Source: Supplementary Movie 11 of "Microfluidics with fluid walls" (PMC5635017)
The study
The authors print small liquid circuits on dishes, held in place by liquid interfaces instead of solid walls and covered with an immiscible fluorocarbon (FC40), and try them out with human cells and bacteria.

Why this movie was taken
It is part of a test with Pseudomonas aeruginosa (strain PAO1) in a Y-shaped circuit on a glass-bottomed dish. Bacteria were pipetted into the central arm and left to attach to the glass. A pump then fed tryptone broth through one inlet and broth with 350 mM DMSO through the other (12 µl/h each), so that a DMSO gradient forms across the flow. Bright-field images, 20× objective, 20 °C. The cells carry no fluorescent marker. Red marks a weak blue dye mixed with the DMSO, recoloured afterwards: stronger red means more DMSO. The dye can look uneven because of variations in the bright-field background. Single panel; the printed clock runs from 0 to 500 min, with about 2 min between movie frames (251 frames). No scale bar is visible in the frames supplied, and the flow direction is not marked.

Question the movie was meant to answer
What do bacteria attached to the glass do over several hours in a DMSO gradient?

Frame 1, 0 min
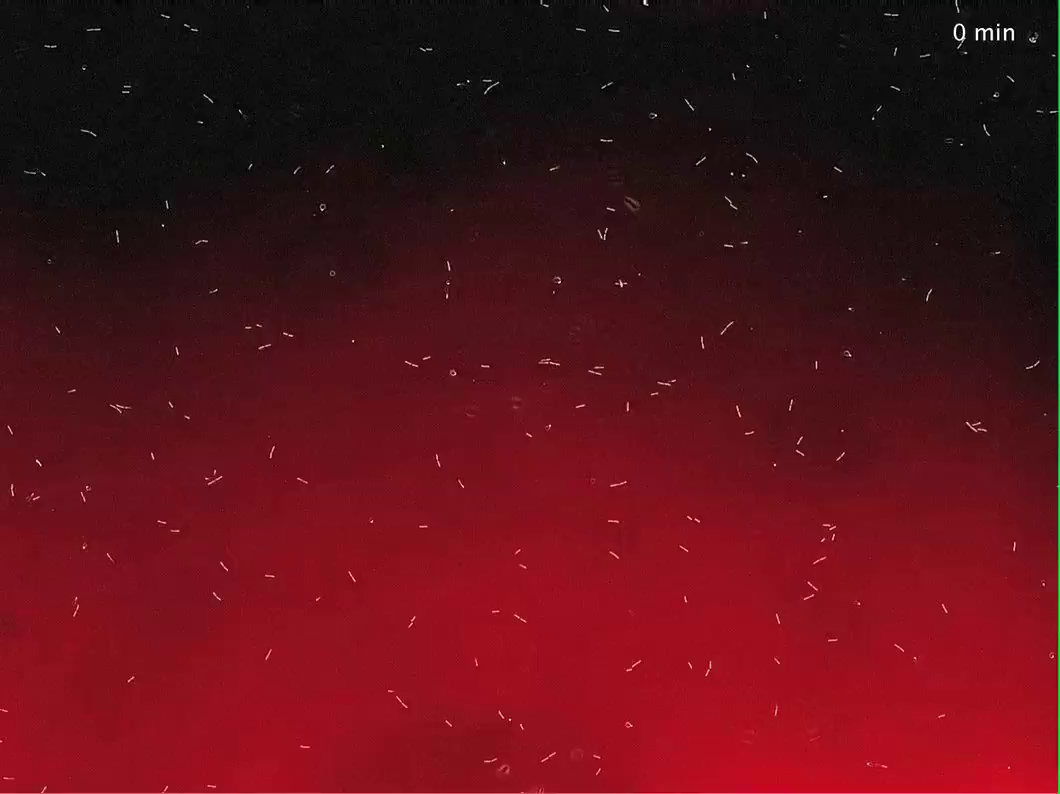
*Pseudomonas aeruginosa* has settled on the glass as a sparse population of mostly single rods, the founding stage from which a biofilm could develop. From other work, surface-attached cells of this species crawl by twitching: type IV pili extend, grip the surface and retract, pulling the cell along, while the Pil-Chp chemosensory system helps control the pili. Twitching *P. aeruginosa* has been reported to bias its movement toward DMSO, reversing more often when heading away from it. Here both streams supply nutrient broth, so the main imposed difference is DMSO. The streams flow side by side and mix mainly by diffusion, giving each cell a lasting cross-flow gradient in which to crawl, divide or detach.

At time zero the dye already grades from almost none to strong, so the gradient is in place, although DMSO, probably a smaller and faster-diffusing molecule, may spread further than the dye. Rods lie at many angles on both sides, with no obvious gathering in high DMSO and no common alignment with flow or gradient. Several form end-to-end pairs, probably dividing or newly divided cells, and there are no large microcolonies. Small dots and rings could be cells standing on one pole, or debris. One frame cannot show movement, so this distribution is the baseline.

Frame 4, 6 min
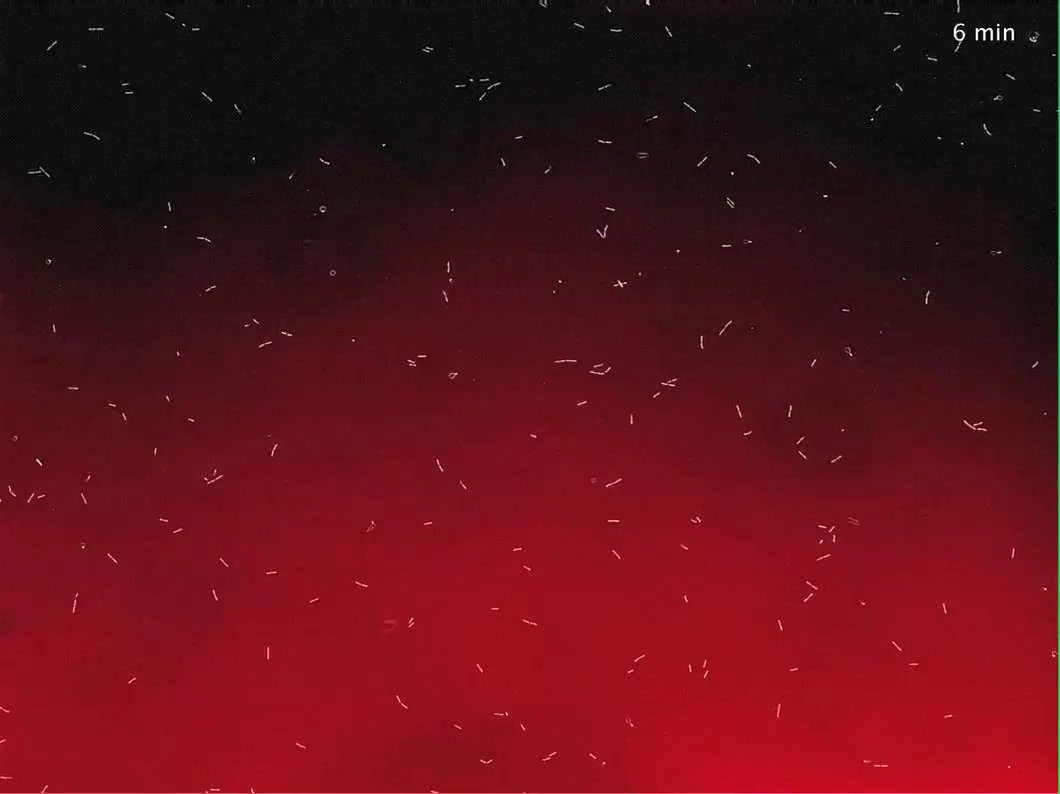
The attached *P. aeruginosa* are already working against the surface, but mostly by pivoting and short steps rather than long crawls. Most rods keep nearly the same place and angle over six minutes, so they are firmly held. A few reposition: mid-gradient, two overlapping rods swing apart into a V by 2 min, then lie almost end to end. Pili pulling from one pole could do this, though flow could also swing a rod tethered at one end.

Several dots become short rods by 4 min and remain so, and one ring on the low-DMSO side also resolves into a rod. This supports the reading of these as upright cells, now tipping flat, which brings more of the cell body against the glass. Other rings stay unchanged and may be debris.

Blurred shapes appearing in single frames are probably unattached cells drifting or swimming above the glass, so exchange with the liquid could still alter local numbers. The steps show no consistent bias toward DMSO yet.

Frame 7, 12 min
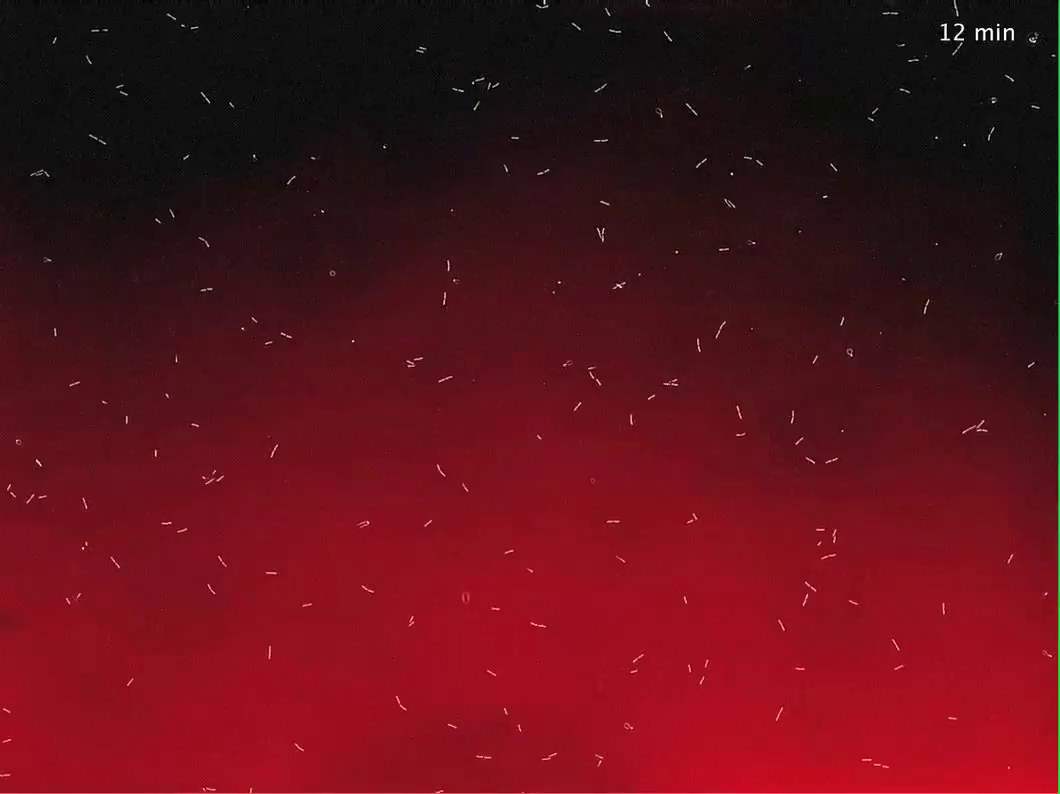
The attached *P. aeruginosa* are still sampling the surface, and the exchange between standing and lying now runs both ways. On the low-DMSO side, a dot lies down as a rod by 8 min and stays down, and a mid-gradient ring also becomes a rod. Another low-DMSO rod shrinks to a short piece beside a dot by 12 min, probably lifting up on one pole. My earlier picture of cells mainly tipping flat was too one-sided: attachment is still reversible for some.

A persistent ring collapses to a dot at 12 min, so it may be a cell tethered by one pole with its free end circling, though this is a guess.

Cell pairs are also loosening. One pair in higher DMSO folds into a V, and a mid-gradient pair loses about half its length by 8 min, so one partner probably left or stood up. A new rod settles on the low-DMSO side by 10 min and stays. Displacements remain about a cell length or less, but of 30 followed cells whose centres shift by more than half a cell, 24 shift toward stronger DMSO. Pivoting also moves a rod's centre, so this is only a first hint of bias.

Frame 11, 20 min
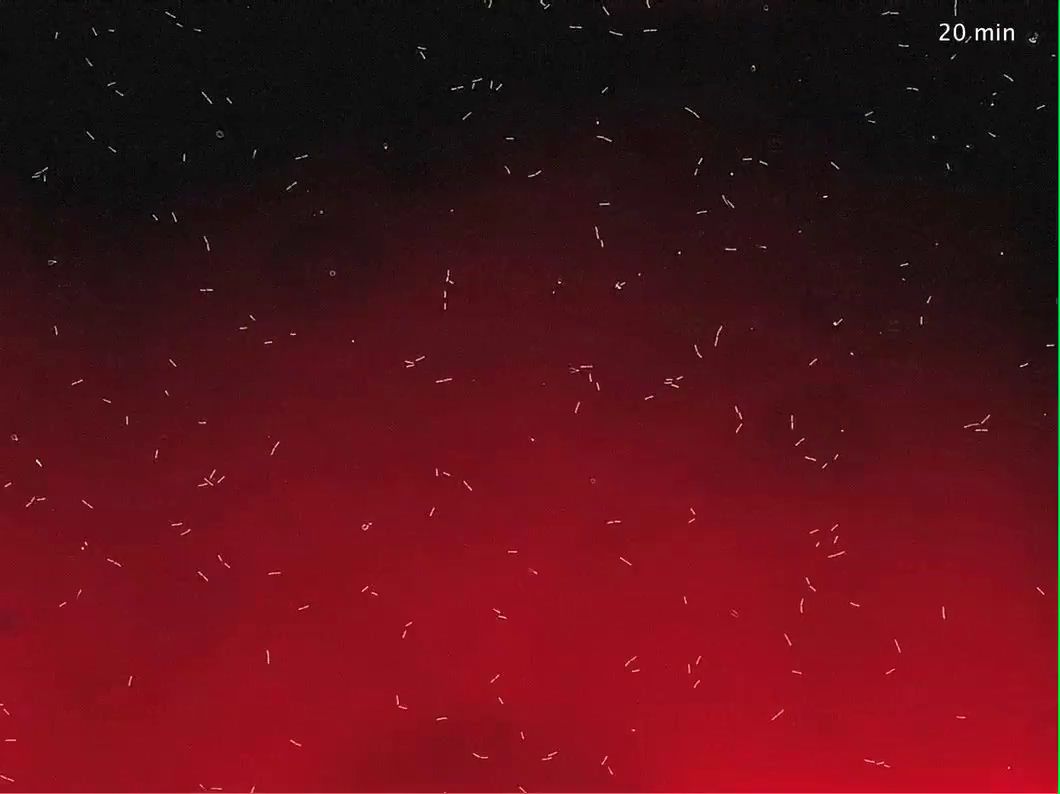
Cell separation is now adding to the surface population, alongside traffic on and off the glass. On the low-DMSO side of mid-gradient, an end-to-end pair holds together as one long line until 16 min, then lies as two offset rods at 18 and 20 min. Nearer high DMSO, a second pair folds at 18 min and its members lie apart by 20. These are probably daughters finishing division: once the shared septal wall is cut, pili pulling on either cell could part them within one 2-min step. Flow could also help.

Arrivals continue. On the low-DMSO side, a new rod appears by 18 min and stays, while another seen at 18 is gone by 20. A dot that appears beside an existing one at 16 min has become a rod by 20, probably a newcomer lying down. Two mid-gradient rings become dots, one from 14 min onward, so they were probably pole-attached cells rather than debris.

Most rods pivot in place, and in these eight minutes their small shifts divide almost evenly between the two directions along the gradient, so the hint of bias seen before 12 min is not strengthened here.

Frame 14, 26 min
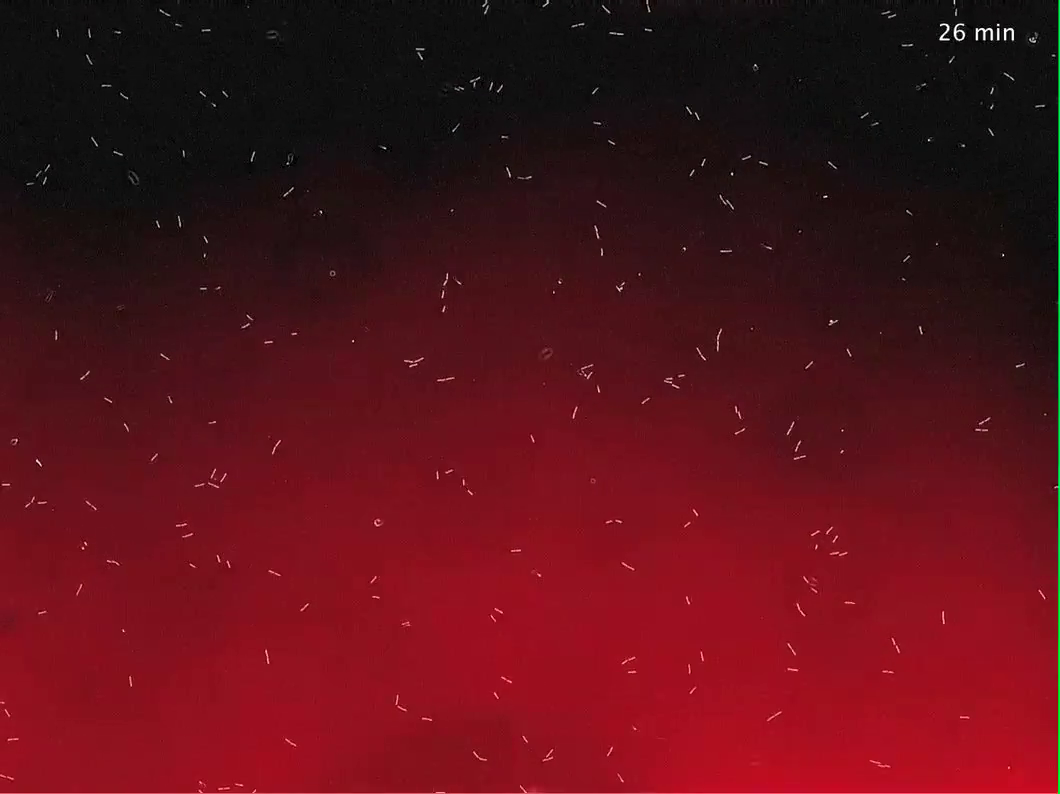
Daughter separation is now the commonest change in the population, and it occurs on both sides of the gradient, so strong DMSO is not visibly blocking the last step of division. In low DMSO, two end-to-end pairs open into separate rods. Mid-gradient, a pair lying in line shows a widening gap by 24 min, and in higher DMSO another pair pulls apart and its members turn to different angles. The gradual opening fits cells moving off after the septum is cut, with pili probably providing the pull.

One rod on the higher-DMSO side makes the clearest crawl so far, about two cell lengths over six minutes in repeated steps the same way. It moves mostly at right angles to the gradient, so it is not evidence for chemotaxis.

Attachment remains reversible: another pair there loses half its length between 24 and 26 min, and one low-DMSO rod blurs, perhaps lifting off the glass. A lean toward DMSO is nevertheless emerging. Few cells crawl far, but of the 28 followed cells that have moved more than a cell length since the start, 21 have gone toward stronger DMSO, while stationary dots and rings stay put. Flow along the streams would not obviously give that direction, so a twitching bias is the likeliest cause.

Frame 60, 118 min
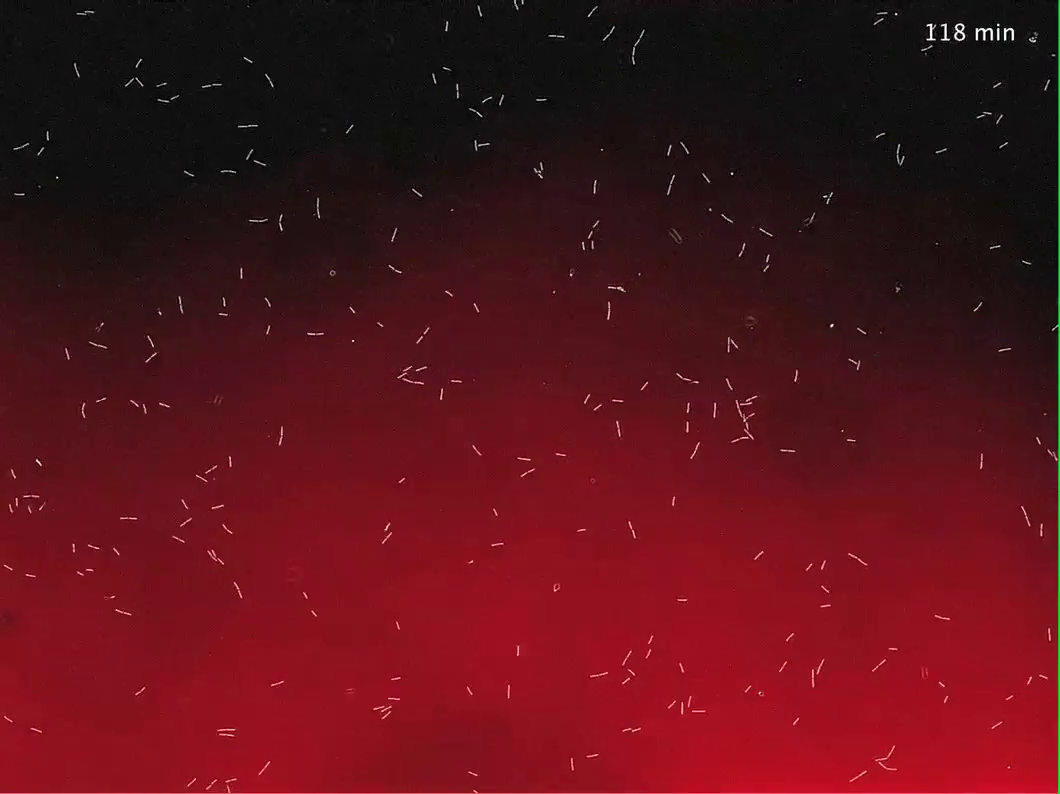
The *P. aeruginosa* population has rearranged almost completely in an hour and a half, so many small twitching steps, divisions and surface exchanges have added up to wide mixing. At least one rod in moderate DMSO lies exactly where it did at 26 min, probably a permanently stuck or inactive cell.

The mixing is not symmetrical. From 104 to 118 min, about a quarter of the followed cells move more than a cell length, and about four in five of those move toward stronger DMSO. They start on both sides of the dye boundary, so this is most simply a twitching bias up the gradient. It is only a bias: one low-DMSO rod crawls more than a cell length the other way over the same minutes.

Numbers have also grown, from about 180 attached cells at 26 min to about 245, so division plus landing outpaces loss, though slowly at 20 °C. Exchange with the liquid persists: on the low-DMSO side, a blurred cell at 108 min is a sharp, flat rod by 112 min and stays, so it probably landed.

A loose group of touching rods now lies mid-gradient, perhaps relatives that stayed close, but elsewhere cells remain scattered. The crawl has not yet emptied low DMSO: the higher-DMSO half holds only slightly over half the cells.

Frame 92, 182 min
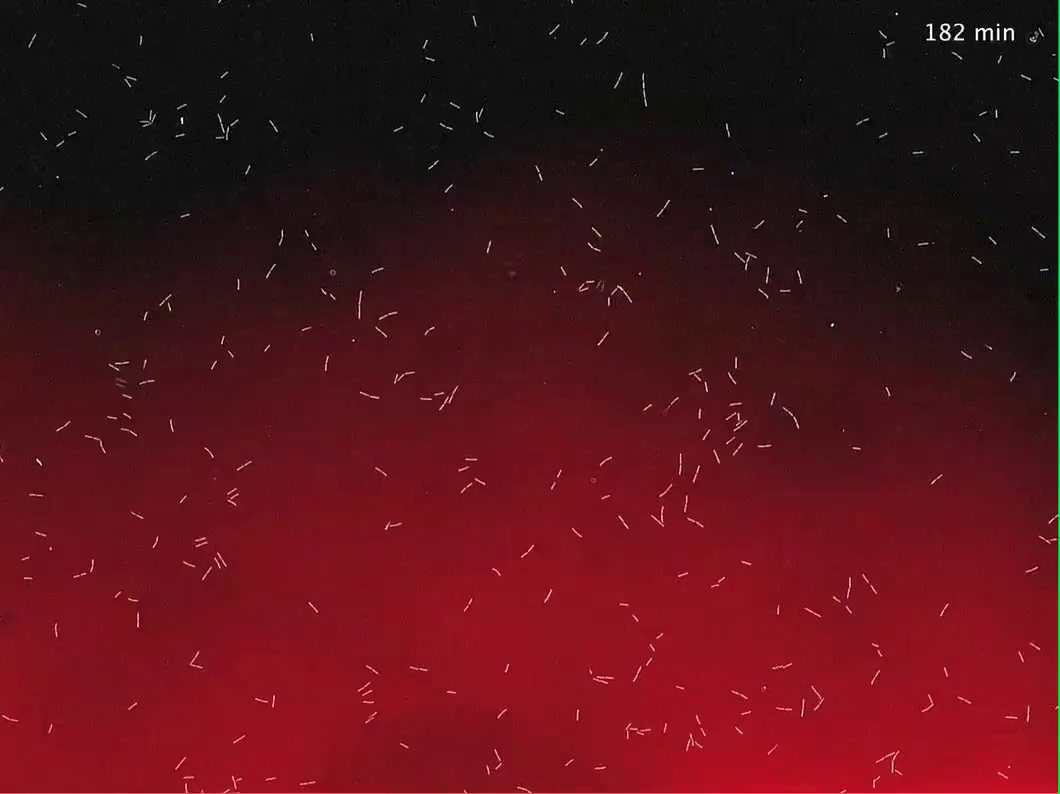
The attached *P. aeruginosa* are now forming loose local groups while the population as a whole creeps up the DMSO gradient. Between 118 and 182 min about a third of the followed cells move more than a cell length within 18 min, and nearly four in five of these go toward stronger DMSO. Cells already in strong DMSO show the same lean. Numbers agree: the population rises from about 245 to 290, but almost all the gain lies in moderate and strong DMSO, while the low-DMSO third stays level. Its divisions are probably offset partly by cells crawling out.

Groups form probably because daughters separate but crawl only a little before dividing again. The mid-gradient group seen at 118 min has gained members and spread into a longer, open patch, part of it reaching toward higher DMSO. Another has gathered in low DMSO, so grouping does not require strong DMSO. Arrivals or cell-to-cell contact could also contribute.

In moderate DMSO, rods lying nearly in line at 172 min are side by side by 176–178 min, probably daughters released from end-to-end contact and pulled past each other by pili. They stay together through 182 min rather than dispersing.

Blurred cells still appear near the groups, so exchange with the liquid continues. A few rings and dots, and at least one rod, have not moved since 118 min; these rings are probably debris or inactive cells.

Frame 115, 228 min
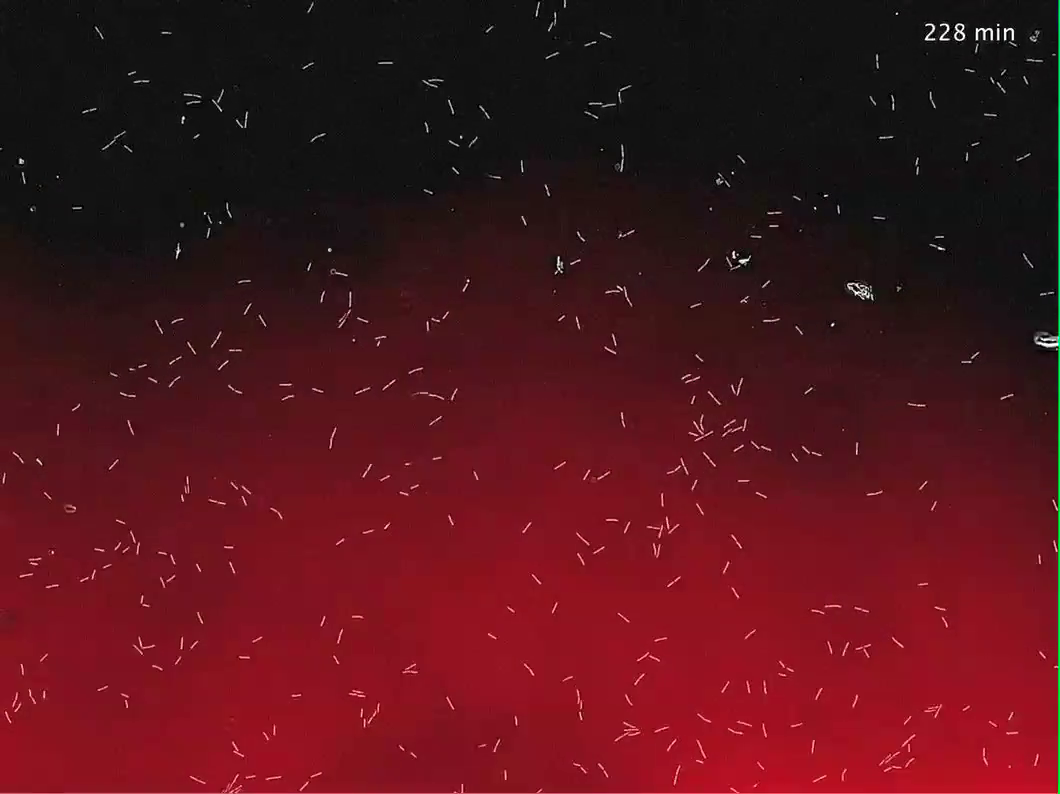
The attached *P. aeruginosa* population is growing denser, and growing more lopsided. It rises from about 290 cells at 182 min to about 375, so division plus landing outpaces loss, even in strong DMSO; but moderate and strong DMSO take most of the gain and the low-DMSO third gains only about one cell in ten. Directed crawling helps explain this. From 208 to 228 min, of about 100 followed cells that move more than a cell length, 86% go toward stronger DMSO, across all parts of the gradient. Local growth adds to what the crawlers bring.

Daughters still take different fates. In low DMSO, rods lying end to end at 208 min fold into an L by 212 min, and by 216 min one remains, now turned. Its partner probably crawled away or lifted off. The open mid-gradient patch persists and stays loose, probably because twitching keeps separating cells before they pack into a microcolony.

From 220 min, clumps several cells across appear, mostly in the low-to-moderate DMSO region. Some are gone within 2 min, while another stays through 228 min. Arrival this fast rules out growth in place; flow probably brought detached bacterial aggregates or debris. Nearby bright dots, one on a rod that had been attached for several frames, may have come with them.

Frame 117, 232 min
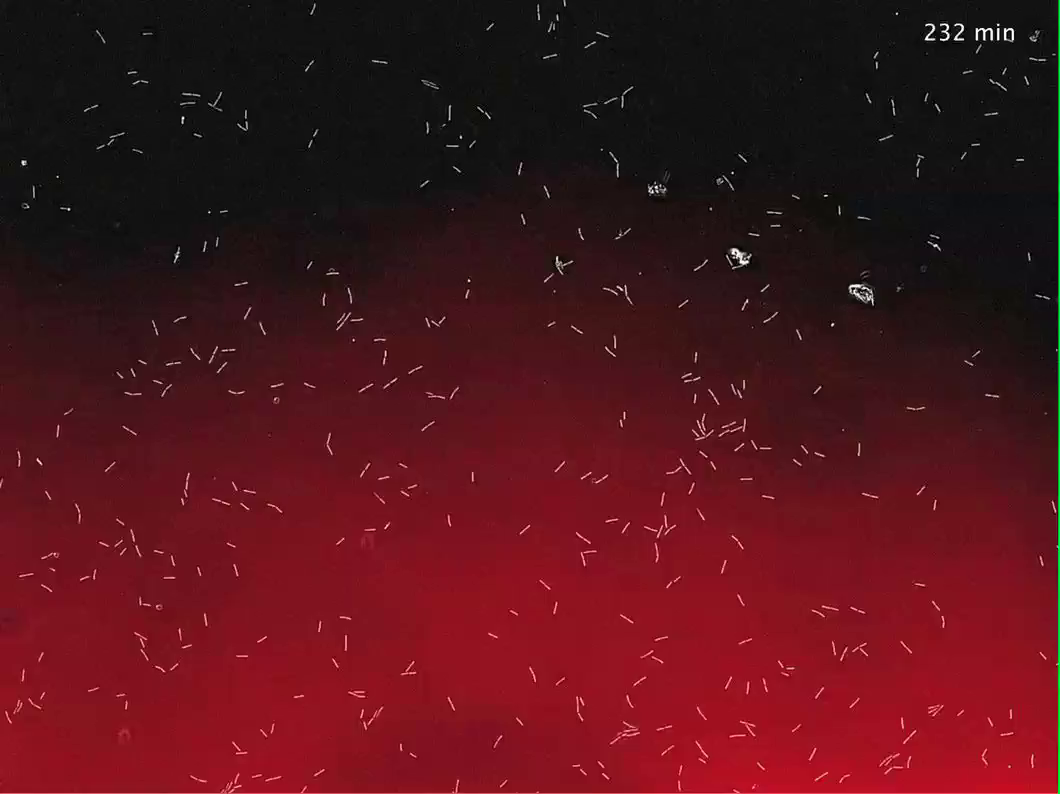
Daughter separation continues among the attached *P. aeruginosa*. In mid-gradient, just above the open patch, a single rod still present at 230 min has become two short rods, slightly offset, by 232 min; septum cutting has probably just freed them. In low DMSO, one long line holds until 230 min, then bends into two rods meeting at an angle, probably a pair giving way at its shared pole. The open patch nearby keeps most of its members in place, so twitching remains local.

Clumps are also accumulating. One at the low-to-moderate DMSO border is absent at 230 min and present at 232, while an established one gains bulk too quickly for growth. Flow probably carries in aggregates or debris that lodge there. Several low-DMSO dots from 228 min have gone, so not everything that touches down stays.

The dye spreads toward low DMSO at 230 min and is back by 232, either a brief flow wobble or background variation. Cells show no matching shift. Four minutes is too short to judge the slow crawl up the gradient, but six of the seven followed cells that move more than a cell length go toward stronger DMSO, so nothing suggests the bias has stopped.

